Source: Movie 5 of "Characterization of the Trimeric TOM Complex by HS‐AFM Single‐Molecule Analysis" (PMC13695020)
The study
The authors purify the TOM complex, the entry gate for proteins into mitochondria, from budding yeast overexpressing its subunits (tags on Tom40 and Tom22). They use HS-AFM, cryo-EM and biochemistry to examine how it is organised and how it behaves with a substrate.

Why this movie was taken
It is one of two movies of TOM with a model substrate, pSu9-DHFR (a mitochondrial presequence from Neurospora crassa fused to dihydrofolate reductase), added to the buffer during imaging. There are no cells: purified molecules lie on APTES-treated mica in detergent-containing buffer at room temperature. Single panel, no fluorescence; colour shows height above the surface, dark (0) to white (10 nm). No label in the two frames supplied says which particle is TOM and which is substrate. Related figure: 6.68 frames per second, original scan 80 × 80 nm; the movie appears cropped to about 64 nm. Printed clock 0.0 to 6.4 s; scale bar 20 nm.

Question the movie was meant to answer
How do substrate particles behave over time in the presence of TOM particles, and can any interaction between them be seen directly?

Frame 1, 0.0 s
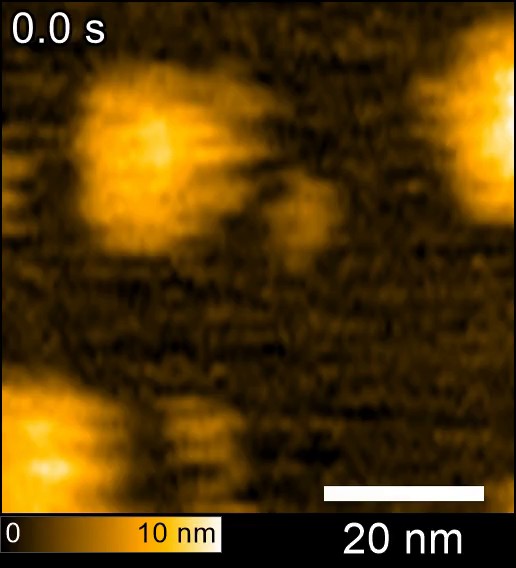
The TOM complex is the main entry gate for proteins made in the cytosol and sent into mitochondria. From other work, its core is built of Tom40 β-barrels, each a channel across the outer membrane, held together by Tom22 with the small subunits Tom5, Tom6 and Tom7; Tom20 and Tom70 are more loosely attached receptors (PMC12305020). Presequences form positively charged amphipathic helices that Tom20 and Tom22 recognise and pass to Tom40. Here pSu9 supplies that signal and DHFR is the folded passenger. With no membrane potential or matrix motor to pull, the experiment can probe encounter, binding and release, but not driven import.

At the start, the field holds two classes of particle. One large particle lies fully in view, about 22 nm across and 7 nm high, and two others are cut off by the edges; these are probably TOM complexes in detergent, broadened by the tip. Two lower bodies, roughly 9 nm wide and 3 nm high, sit beside large particles and are plausibly pSu9-DHFR, though a dissociated TOM subunit or detergent could look similar. The one beside the central complex is separated from most of it by a narrow low gap, so it is close but not clearly bound. The central complex also carries a low shoulder on its upper right rim, only about 2 nm high, which could be bound substrate, a receptor domain or detergent. A single frame cannot distinguish specific recognition from chance adsorption on the mica.

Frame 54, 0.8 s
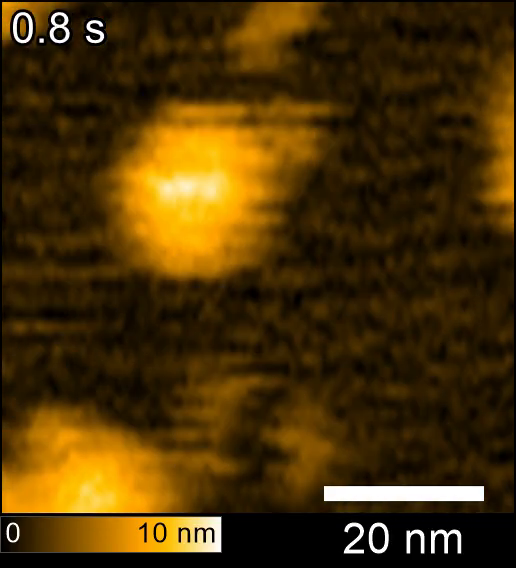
The small bodies, probably pSu9-DHFR, are moving over the surface while the large TOM-like complexes stay put; the complexes' shared shift of about 7 nm is mostly stage drift. The body beside the central complex separates from it by 0.1 s, looks weaker and smaller at 0.3–0.5 s, and has gone from that site by 0.6 s. Meanwhile, another low body lies just below the complex at 0.5 s. A low streak touches the lower left flank at 0.5 s and a broader body joins the upper left rim at 0.6 s; both are gone one scan later, so these are brief contacts. Several bodies are cut into streaks, as expected for particles moving during the 0.15 s scan, so I cannot tell which are the same molecule.

One low lobe behaves differently. The shoulder on the complex's upper right rim, about 2 nm high, keeps the same place on the complex in all six scans from 0.0 to 0.8 s while other bodies come and go. It could be substrate held for at least 0.8 s, or a receptor domain or detergent belonging to TOM. Its confinement to one part of the flank makes tip trailing a poorer explanation for it than for the ragged edge below it.

The free bodies' turnover favours weak, reversible contact with mica, perhaps with brief encounters at TOM; the tip may also nudge them. The complex's brighter summit now is within its earlier flicker, so it does not show binding.

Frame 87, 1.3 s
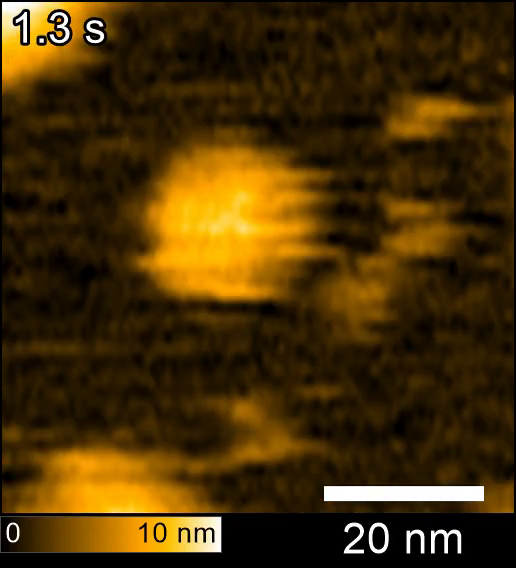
The longest-lasting attachment so far ends, while the small bodies, probably pSu9-DHFR, make a new contact on the other side of the central TOM-like complex. The low shoulder on the upper right rim is still in place at 0.9 s but has gone by 1.1 s, after at least 0.9 s at one site. A streaked low body lies just off the right flank at 1.1 s, roughly 9 nm from where the shoulder was. It may be the released material, but a newcomer is equally possible, and a TOM domain could simply have folded away.

At 0.9 s a low, elongated body reaches about 13 nm from the complex's lower edge toward the neighbouring complex. It is still there at 1.1 s, now bent, and has left the rim by 1.3 s, when a low body lies more than 10 nm below. This contact lasts a few tenths of a second at most. The elongated body could be substrate with its presequence extended, two molecules in line, or one molecule moving while the tip scans past.

Other low bodies sit off the right and lower right flank at 1.3 s, so more than one mobile molecule is probably present. The right flank is frayed at 1.3 s, to which tip trailing may add. The complex's main body keeps its size and height; contact and loss are visible, specific recognition is not.

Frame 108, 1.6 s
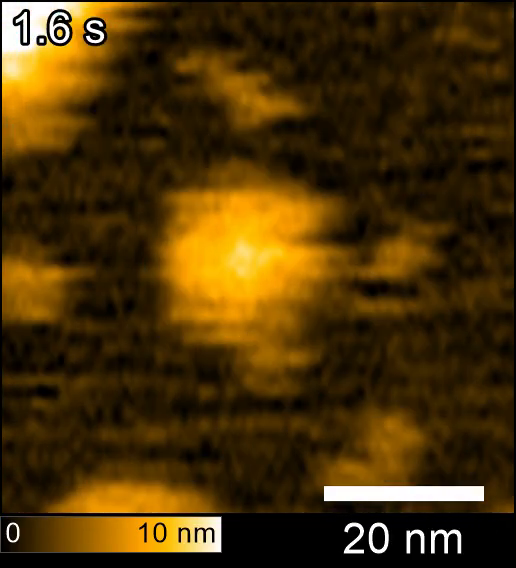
A small body, probably pSu9-DHFR, makes another contact with the central TOM-like complex and appears to slide along its rim. It lies off the lower right flank at 1.3 s, sits against the lower right corner at 1.4 s, and by 1.6 s a similar low lobe is continuous with the underside. If this is one molecule, it has moved about 9 nm along the rim in one scan after allowing for drift, as a weakly held substrate sampling the receptor surface might. A second molecule or a swinging TOM domain could also make the lobe, and tip broadening can merge neighbours, so this is contact rather than proven binding.

Other small bodies still come and go, with new ones above the complex and to its left at 1.6 s, so the surface is probably being resupplied by exchange with solution or diffusion. The upper right rim, where the earlier shoulder sat, stays bare, so that material has not come back. The complex's frayed flank smooths at 1.4 s, then projects again, which suggests mobile material. The neighbouring complex frays on the same side at 1.6 s, however, so tip trailing remains possible.

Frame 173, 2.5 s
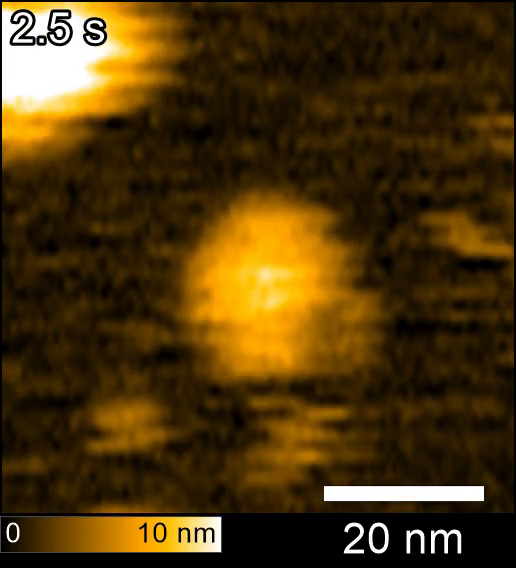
The small bodies, probably pSu9-DHFR, make repeated brief contacts with the central TOM-like complex, at changing places on its rim. The underside lobe shrinks at 1.7 s and is gone by 1.9 s, when a compact body lies at the lower right corner. At 2.1 s a low, elongated body joins the lower left flank. By 2.2 s a frayed body touches the left side instead, and by 2.4 s the rim looks clear. A new low shoulder appears on the lower right flank at 2.5 s.

Each contact lasts only one or two scans, up to about 0.3 s. Such turnover fits weak, reversible sampling, and in other work presequences bind Tom20 weakly and dynamically. The scattered sites, with other bodies passing nearby, also fit chance collisions on mica. The ragged flank is smooth at 2.4 s, so its projections are not a constant part of the complex.

Drift brings the neighbouring particle further into view; at 10 nm or more it is taller than the central complex, possibly a cluster rather than a single TOM.

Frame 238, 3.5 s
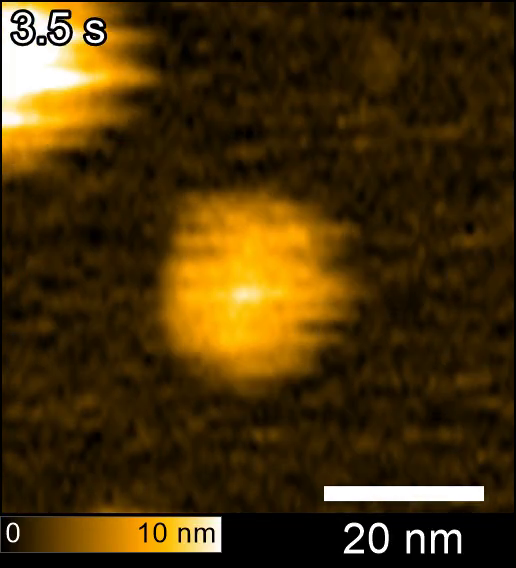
The small bodies, probably pSu9-DHFR, crowd around the central TOM-like complex and then leave, so this burst of contacts ends without clear capture. By 2.7 s the shoulder on the lower right has gone, and low bodies touch the lower left flank and the upper right edge. At 2.8 s one broad body joins the right side while another trails from the underside. By 3.0 s a body lies several nanometres off the right side, and by 3.2–3.3 s the visible ones are well away, above the complex. At 3.5 s only a very faint one remains, probably because the others desorbed or moved out of view.

The thin bridge at 3.0 s could be an extended tether, but it lines up with a bright streak across the summit, so a scan-line artefact is likelier. The right flank stays about equally ragged from 2.8 to 3.5 s even though the small bodies leave. That weakens hopping substrate as its cause. The taller neighbour frays most on the same side at 3.3–3.5 s, which favours tip trailing, although bound flexible material remains possible.

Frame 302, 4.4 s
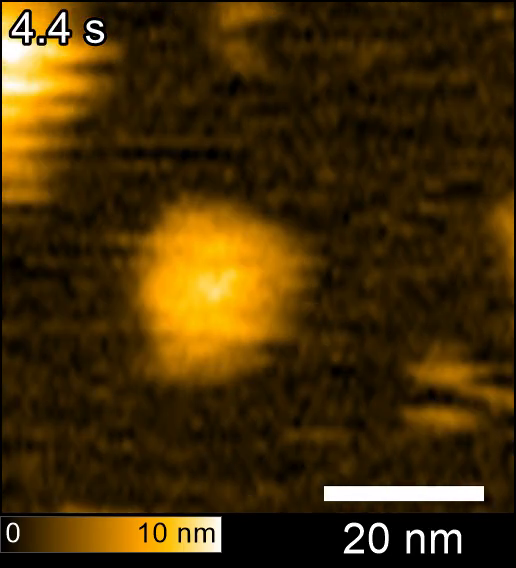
The small bodies, probably pSu9-DHFR, return near the central TOM-like complex but mostly pass it by, so its neighbourhood refills without capture. Bodies appear toward the upper right at 3.6 s; one lies about 10 nm off that flank at 3.8 s, and another, or the same one, lies farther out at 3.9 s. At 4.1 s only a short streak shows below the complex, and by 4.4 s split, streaked material lies farther off. This suggests fast diffusion or renewed adsorption, and the molecules cannot be matched between scans.

The one possible contact is a low lobe under the complex at 3.9 s, gone by 4.1 s. It could be a briefly held substrate or a moving TOM domain.

The complex's right flank frays strongly until 3.8 s, then smooths considerably. At 4.4 s the taller neighbour frays much more than the complex, so tip trailing need not affect both equally, and mobile material on the particles remains possible. The complex's size and summit height are otherwise unchanged.

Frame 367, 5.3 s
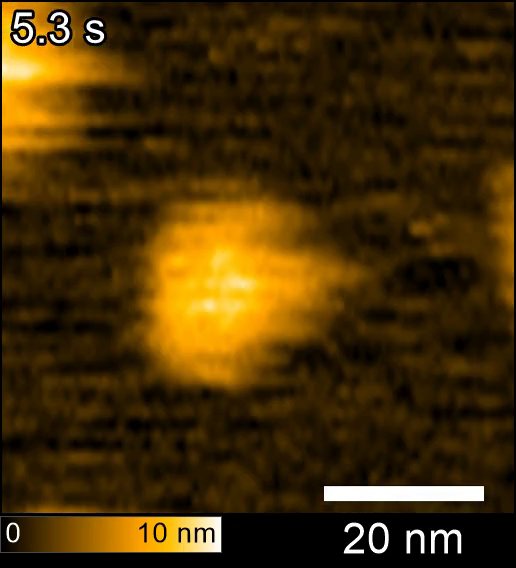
A small body, probably pSu9-DHFR, stays at the underside of the central TOM-like complex for about three scans, the longest underside contact so far, and then the right flank grows outward. Low bodies lie well away from the complex at 4.5 and 4.7 s. At 4.8 s a bent, low body reaches from the underside to about 14 nm below, much like the one at 0.9–1.1 s. At 5.0 s a compact body sits against the same part of the underside, and at 5.1 s only a flat, low lobe remains against the rim, which has largely gone by 5.3 s. One substrate that was first extended, then drawn in close and then lost would fit this order. Two molecules in succession, one moving during the scan or a mobile TOM domain would fit too.

The right flank frays widely at 5.1 s and by 5.3 s forms a wedge projecting about 5 nm, with almost no free bodies nearby. Averaged along the flank, its edge lies roughly 2 nm farther out than before. Newly held substrate or a swung-out flexible domain could produce this, but the taller neighbour trails the same way at the same time, so tip trailing remains possible. Whether the wedge persists will help decide.

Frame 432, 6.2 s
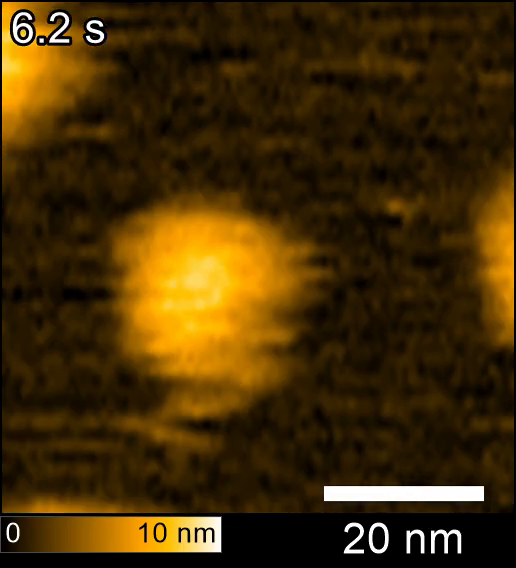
The right flank of the central TOM-like complex stays extended for most of this interval, and a new contact by a small body, probably pSu9-DHFR, forms on its underside. The wedge of 5.3 s breaks into shifting projections by 5.4 s, but the flank as a whole remains about 2 nm farther out than before 5.1 s until 6.0 s, enlarging the complex's outline by roughly 15–20%. It then recedes partly at 6.2 s. Material held there for about a second, substrate or a loosened TOM domain, could do this. However, the taller neighbour also frays strongly through 6.0 s and smooths at 6.2 s, and this shared timing favours tip trailing for much of the change, including the thin spike at 5.6 s. Summit height does not change.

Low bodies pass at a distance on the upper right at 5.4 s, below the complex at 5.6–5.7 s and on the upper right again at 5.9 s. At 6.0 s a low body touches the lower left corner, and by 6.2 s a low lobe with a thin tail lies under the middle. One molecule sliding roughly 9 nm along the rim would fit weak sampling, but a second molecule or a mobile TOM domain would look the same. Contact is visible; specific recognition is not shown.

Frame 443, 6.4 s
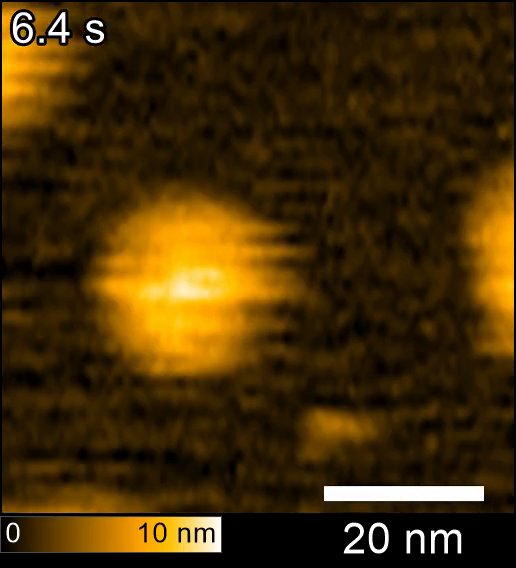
The contact under the central TOM-like complex ends within about one scan, so it too was brief. At 6.4 s the low lobe and its tail have gone, leaving a clean, rounded underside. A compact low body, probably pSu9-DHFR, now lies about 10 nm off the lower right, clear of the complex. If it is the molecule that made the contact, it moved roughly 15 nm between scans, as a released, weakly adsorbed protein might. A newcomer is equally possible, as is a TOM domain that has folded back.

The summit looks brighter, but the bright band shares its scan lines with a spike on the left flank, so it is probably a scanning effect rather than a structural change. The right flank frays again, though its edge stays nearer its usual position than at 5.3–6.0 s; too little of the taller neighbour remains in view to compare.

Over 6.4 s, mobile bodies touch the complex repeatedly, mostly for one to three scans; only the shoulder of the first 0.9 s kept one site for longer. The main body of the complex does not break up. That fits reversible sampling of TOM by substrate, but without labels, chance collisions on mica cannot be excluded.

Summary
TOM is the protein entry gate of mitochondria. From other work, Tom20 and Tom22 recognise presequences and pass them to the Tom40 channels, and presequences switch between binding states on Tom20 (PMC12305020). Here, with no membrane potential or matrix motor, only encounter and release can be probed. The central particle, probably a TOM complex in detergent, is about 22 nm across and 7 nm high. Its main body does not break up in 6.4 s, although its right flank bulges by about 2 nm at 5.1–6.0 s. Smaller bodies about 3 nm high, probably pSu9-DHFR, come and go around it. A low shoulder holds one site on the upper right rim from 0.0 to 0.9 s and is gone by 1.1 s. Other contacts, at about 0.5–0.6, 0.9–1.1, 1.4–1.7, 1.9–2.2, 2.5–2.8, 4.8–5.1 and 6.0–6.2 s, mostly last one to three scans each. The free bodies cover about 6% of the open surface up to 2.8 s and 2–3% afterwards, and contacts become rarer with them, as expected for collision-limited encounters.

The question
The movie answers this partly. It clearly shows that the small bodies are mobile and short-lived on the surface, and that they repeatedly approach, touch and leave the TOM-like complex. The best contacts are at 0.9–1.1, 1.6, 2.1, 2.8, 4.8–5.0 and 6.2 s; clear separation is seen at 1.3 and 6.4 s, and quiet periods at 3.5 and 5.3 s. This is compatible with weak, reversible sampling of TOM by substrate. It does not show specific recognition: the particles are unlabelled, molecules cannot be followed between scans, and tip broadening can merge neighbours. Beyond the rim, small bodies are no denser near the complex than farther away. In the paper's Movie 1, whose title names no substrate, similar low bodies also move around TOM and touch it, and TOM frays on the same side. Such bodies look rarer in Movie 3, also without named substrate but scanned more slowly. So some bodies here may not be substrate. The movie shows no translocation.

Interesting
First, the upper right shoulder stays at one place for at least seven scans and then vanishes, far longer than the other contacts. It is the best candidate for a bound and released substrate, but a folding receptor domain or lost detergent would look the same. I am sure it persists and disappears, not what it is. Labelled substrate, or the same imaging with a presequence mutant, would test it.

Second, low, elongated bodies reach about 11–15 nm from the underside at 0.9–1.1, 2.1 and 4.8 s, and the last is followed by a compact body at 5.0 s and a flat lobe at 5.1 s. They could be substrate with its presequence extended and then drawn in, two molecules in line, or one moving during the scan. Confidence is low. Comparing DHFR alone, pSu9-DHFR with methotrexate (which stabilises folded DHFR) and faster scans would test this.

Third, contacts fall at several places but mostly on the underside, in about 12 of 19 scans with contact. A receptor facing that way could cause this, but the region below the complex is also busier with free bodies, so uneven supply may be enough. Dwell times on differently oriented complexes and on bare mica could be compared, using TOM lacking Tom20 or Tom22's cytosolic domain.

